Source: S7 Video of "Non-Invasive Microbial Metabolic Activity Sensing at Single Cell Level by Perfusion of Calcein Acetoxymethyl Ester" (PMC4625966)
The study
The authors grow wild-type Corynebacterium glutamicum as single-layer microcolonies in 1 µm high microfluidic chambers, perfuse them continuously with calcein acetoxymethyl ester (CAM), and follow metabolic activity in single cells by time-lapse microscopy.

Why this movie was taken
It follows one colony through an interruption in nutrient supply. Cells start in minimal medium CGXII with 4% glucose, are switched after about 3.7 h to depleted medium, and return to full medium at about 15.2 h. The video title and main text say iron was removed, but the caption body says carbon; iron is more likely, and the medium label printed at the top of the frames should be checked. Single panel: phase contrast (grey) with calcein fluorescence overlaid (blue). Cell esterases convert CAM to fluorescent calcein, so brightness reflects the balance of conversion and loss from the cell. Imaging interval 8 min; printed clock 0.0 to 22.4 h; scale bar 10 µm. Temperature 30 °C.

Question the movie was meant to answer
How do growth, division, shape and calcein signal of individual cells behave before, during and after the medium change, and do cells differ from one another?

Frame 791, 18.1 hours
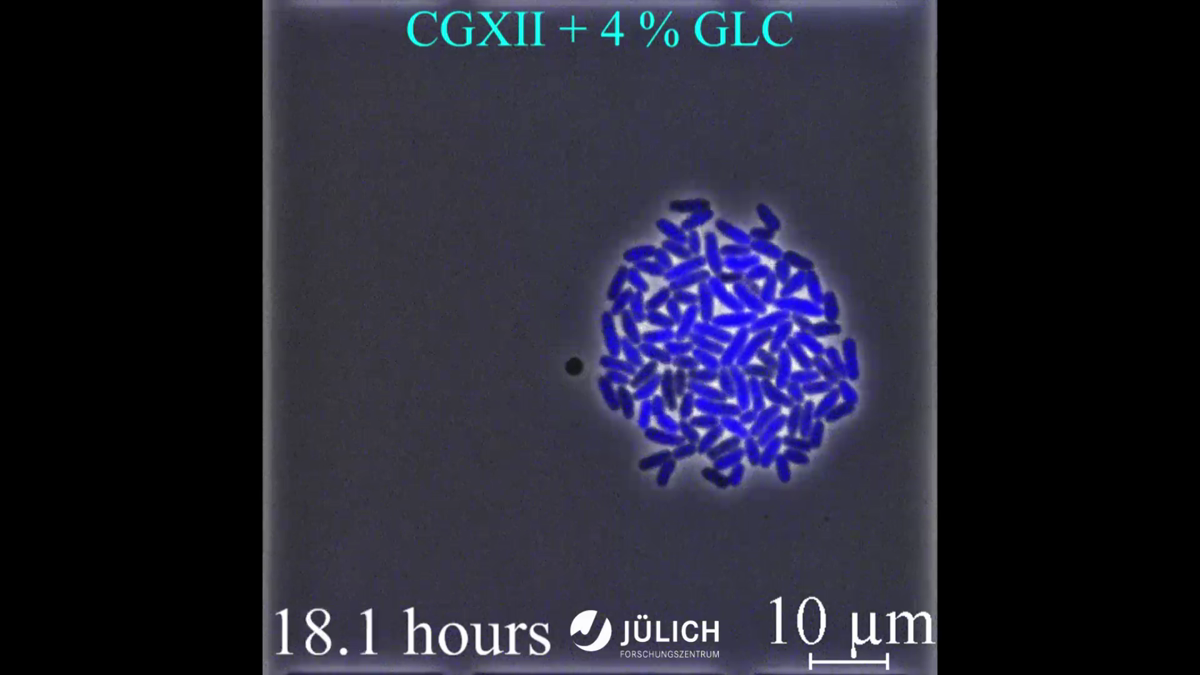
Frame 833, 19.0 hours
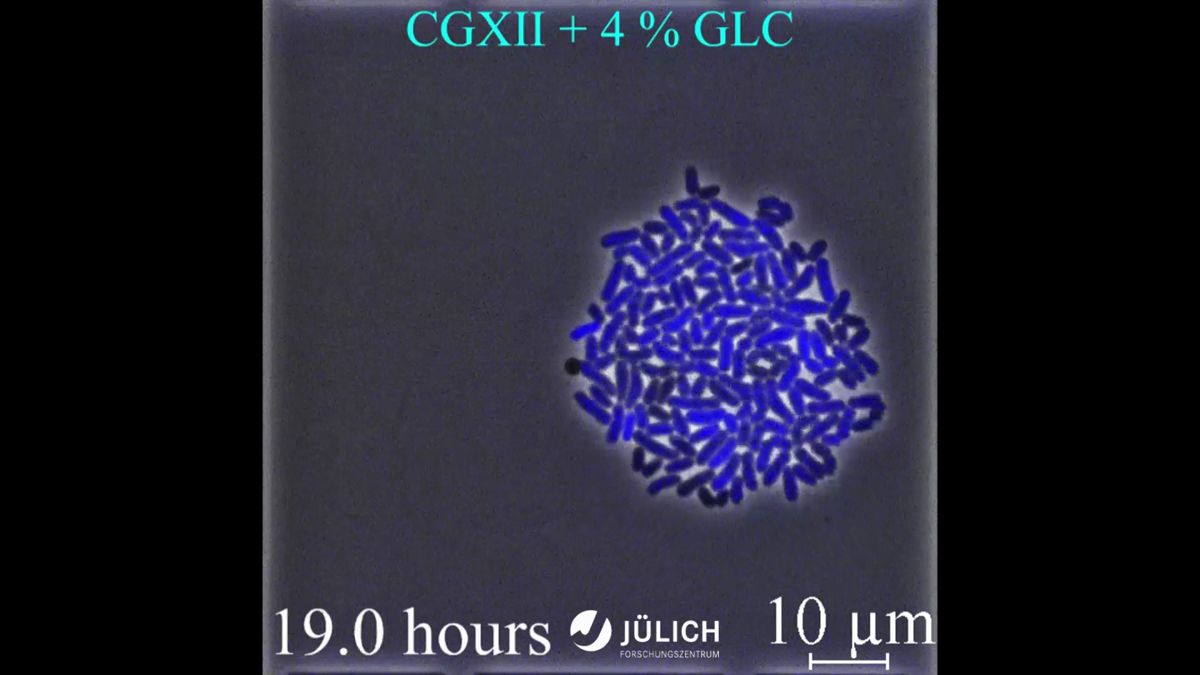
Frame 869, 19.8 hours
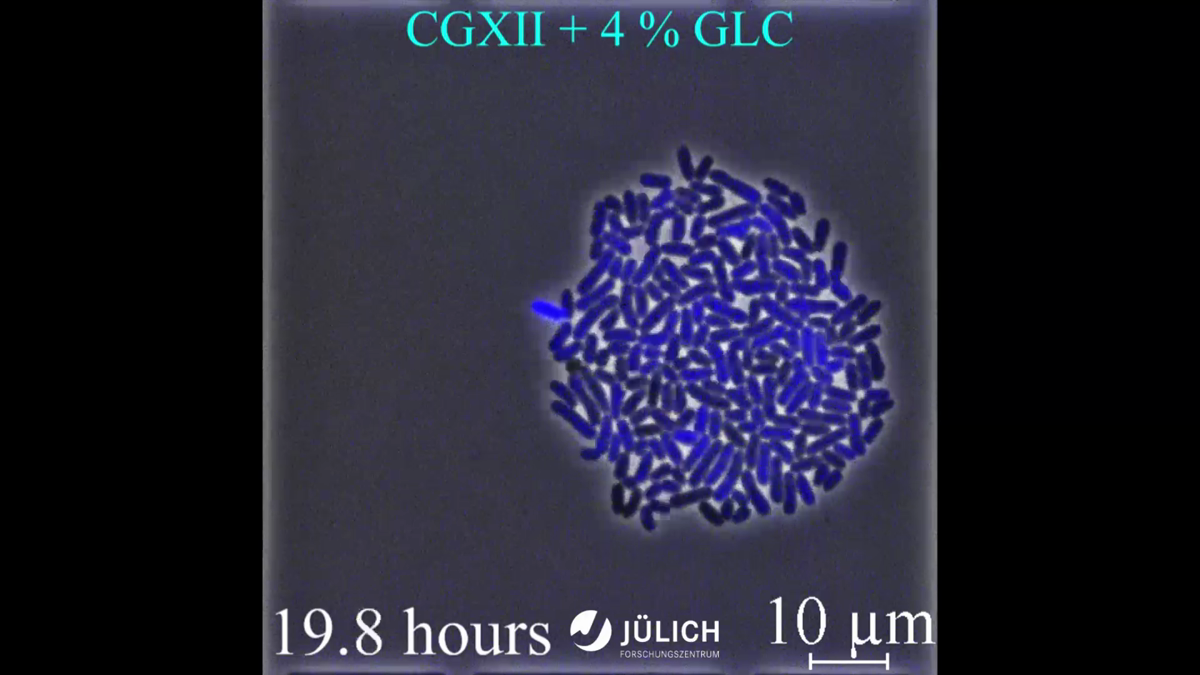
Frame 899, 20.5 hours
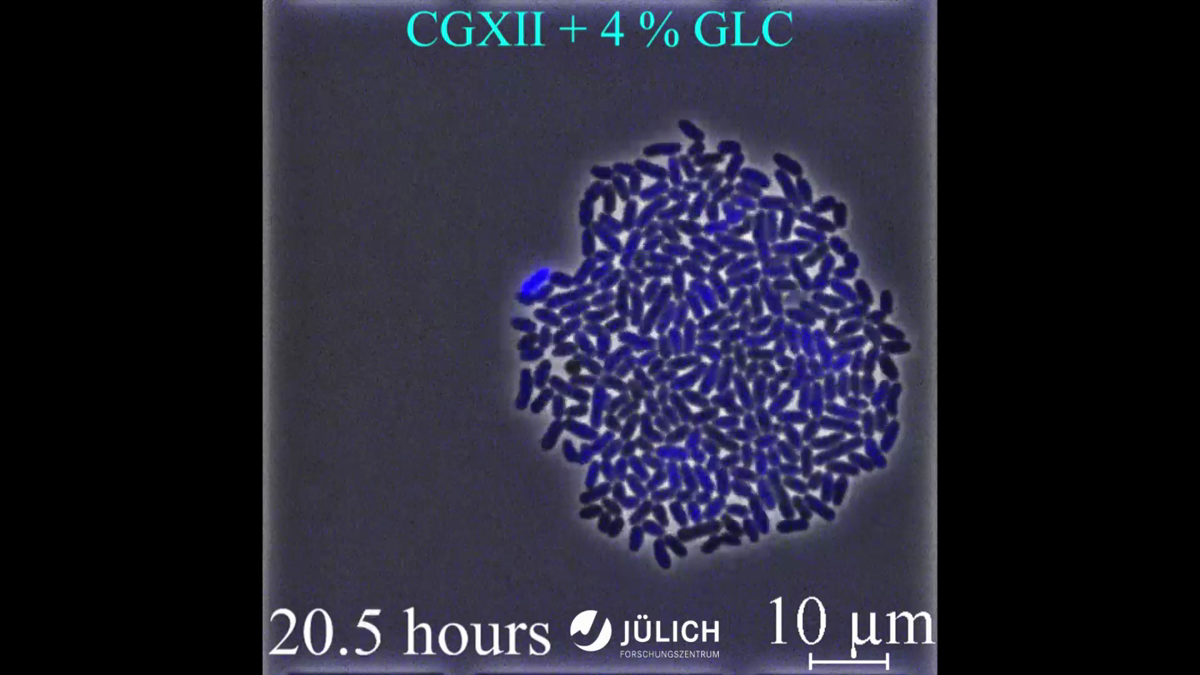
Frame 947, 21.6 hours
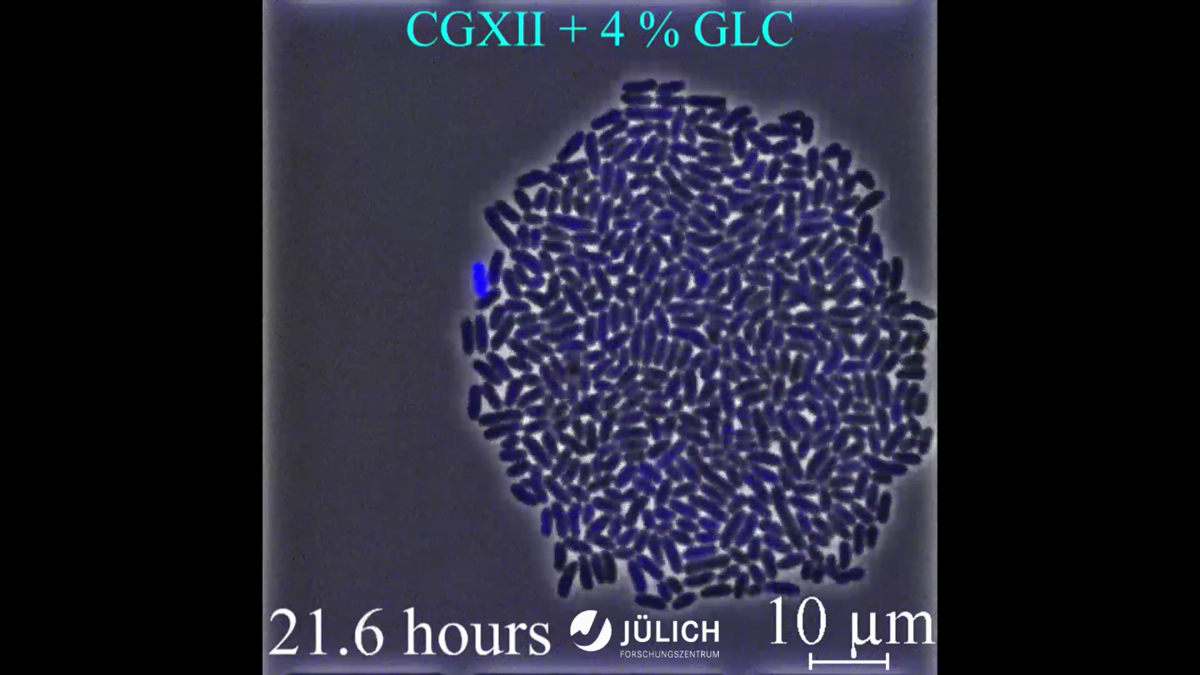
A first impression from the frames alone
Abrupt calcein loss at the moment of V-snapping, reversed within minutes in one daughter. Per the notes' close-up inspection, a rod with ordinary calcein snaps at about 18.6 h and both daughters are suddenly darker, the larger almost empty. It is still dark at 18.9 h and brighter than its neighbours at 19.0 h. Other divisions in this movie keep their signal; at 0.7 h, for example, both daughters stay bright. Known: snapping involves a mechanical tear of the outer wall. Inference: this snap may have briefly breached the inner envelope or permeability barrier, letting calcein out and then admitting more CAM. A cell refilling after near-total loss would imply resealing with esterase activity preserved. This is separate from the later arrest, although damage could link them.

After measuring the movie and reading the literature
Dividing bacterium loses dye, then one daughter overfills
In one bacterium recovering from iron starvation, both daughters lost much of their fluorescent dye within 8 minutes of snapping apart; about 24 minutes later the larger one began to overfill and never grew, while its dim sister grew.

This is one event, and its cause is untested: no impermeant dye, protein marker, raw data or seconds-scale imaging exists.

Seen. A rod on the left rim of a Corynebacterium glutamicum colony, about three hours after iron returned, V-snaps between two 8-min images. In that interval the larger daughter falls to near local glow (104 to 39) and the smaller to 68. The larger one's drop is the most extreme of 3,066 locally normalised steps (0.41; 1st percentile 0.81). It stays dark for three images, sharp in phase and joined to its sister, so focus loss and mistaken identity are ruled out. It then overfills: S7 saturates, but S9, the same cell at lower gain, climbs from 22 to about 122 over 1.3 h while neighbours read 3-8. Its area is flat from birth; the dim sister grows and seems to divide.

Corrections. The mother had dimmed from 153 to 104 before the snap. And other divisions do not all keep their signal: drops below 0.8 occur in 7 of 277 division-like steps in S7 and 5 of 180 in S6, five- to six-fold above other steps. Of 13 viewed, 12 lie at separations, 11 distinct; only this one emptied and overfilled within the frames viewed.

Why? The 10.6-min loading half-time implies about 41% loss in 8 min if supply stopped. The larger daughter's loss (about 79% after glow subtraction, linear display assumed) exceeds this and favours a leak; the sister's (about 44%) does not need one. Early dimming, energy-dependent export and bright non-growers in S12 without an evident dark step (14 frames) favour a change in export or CAM entry. Blocked export alone could overfill a cell. Unlike S8's lysed cells, this daughter did not end dark and pale. Opening and resealing of the inner membrane remain inference.

Known. The authors plot this cell in Fig 8B (trough near 115 AU, rise to about 220), and show it in Fig 8E and S9, calling it non-growing but active. Fig 7C gives colony means only. In the passages read, loss at the snap is not discussed. PMC4999543, opened, shows mechanical snapping in about 10 ms in this species, with no leakage mentioned in the passages read. Five searches found no report of dye loss and refilling at snapping. What is left as new is the abrupt shared loss and the opposite fates, in one pair.

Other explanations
1. Change in active export or CAM entry, no tear (about 33%). Export is energy-dependent and clears cells quickly after glucose returns (Fig 5B). For: pre-snap dimming; sister's loss size; blocked export alone could overfill, given fast gross conversion. Against: largest step coincides with the snap and exceeds normal turnover.
2. Outer (mycolate) layer damage only (about 14%). For: could raise CAM entry later. Against: does not by itself explain sudden loss.
3. Optical or display effect as whole cause (about 5%). For: rim position, smaller cells, neighbour glow, S9 display floor; likely contributes to the partial drops elsewhere. Against: three dark images with sharp outline while several nearby cells read 105-130.
4. Mistaken identity (under 2%): the joined V is tracked throughout.
5. Final lysis: excluded, since one daughter fills and the other grows.

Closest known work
PMC4625966 (source, opened): same cell; trough, rise and arrest are plotted and filmed. Left as new: reading the trough as an abrupt loss within the snap interval, in both daughters, with opposite fates.
PMC4999543 (passages opened): C. glutamicum and M. smegmatis snap in about 10 ms by mechanical fracture, with membrane dye, phase and SEM; the passages read mention no leakage of small molecules. Same: mechanical snap in this species. Differs: no cytoplasmic dye, no refilling or arrest.
Not opened, search abstracts only: PMC3585148 (RipA dysregulation compromises mycobacterial integrity; genetic), PMC9897464 (RipA-mediated separation, machinery), PMC12663178 (E. coli permeabilised by cavitation; imposed from outside). Five searches found no report of dye loss and refilling at snapping.

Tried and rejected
Repeated frames: held images only, real updates every 8 min. Focus: outline sharp. Saturation: S9 used for the bright phase; S9 rejected for the loss because its low end is clipped to zero. First survey run returned nothing and was rerun. Division-like steps are defined by area ratio and include mis-segmentation; one of 13 viewed is not a separation, one (x722,y489) comes from an already dark mother. The control steps were not viewed. Phase density as a test of cytoplasm loss (22-23 to 25-27) is not interpretable because overlay and cell size alter it. Mother dimming before the snap was not compared with other mothers.

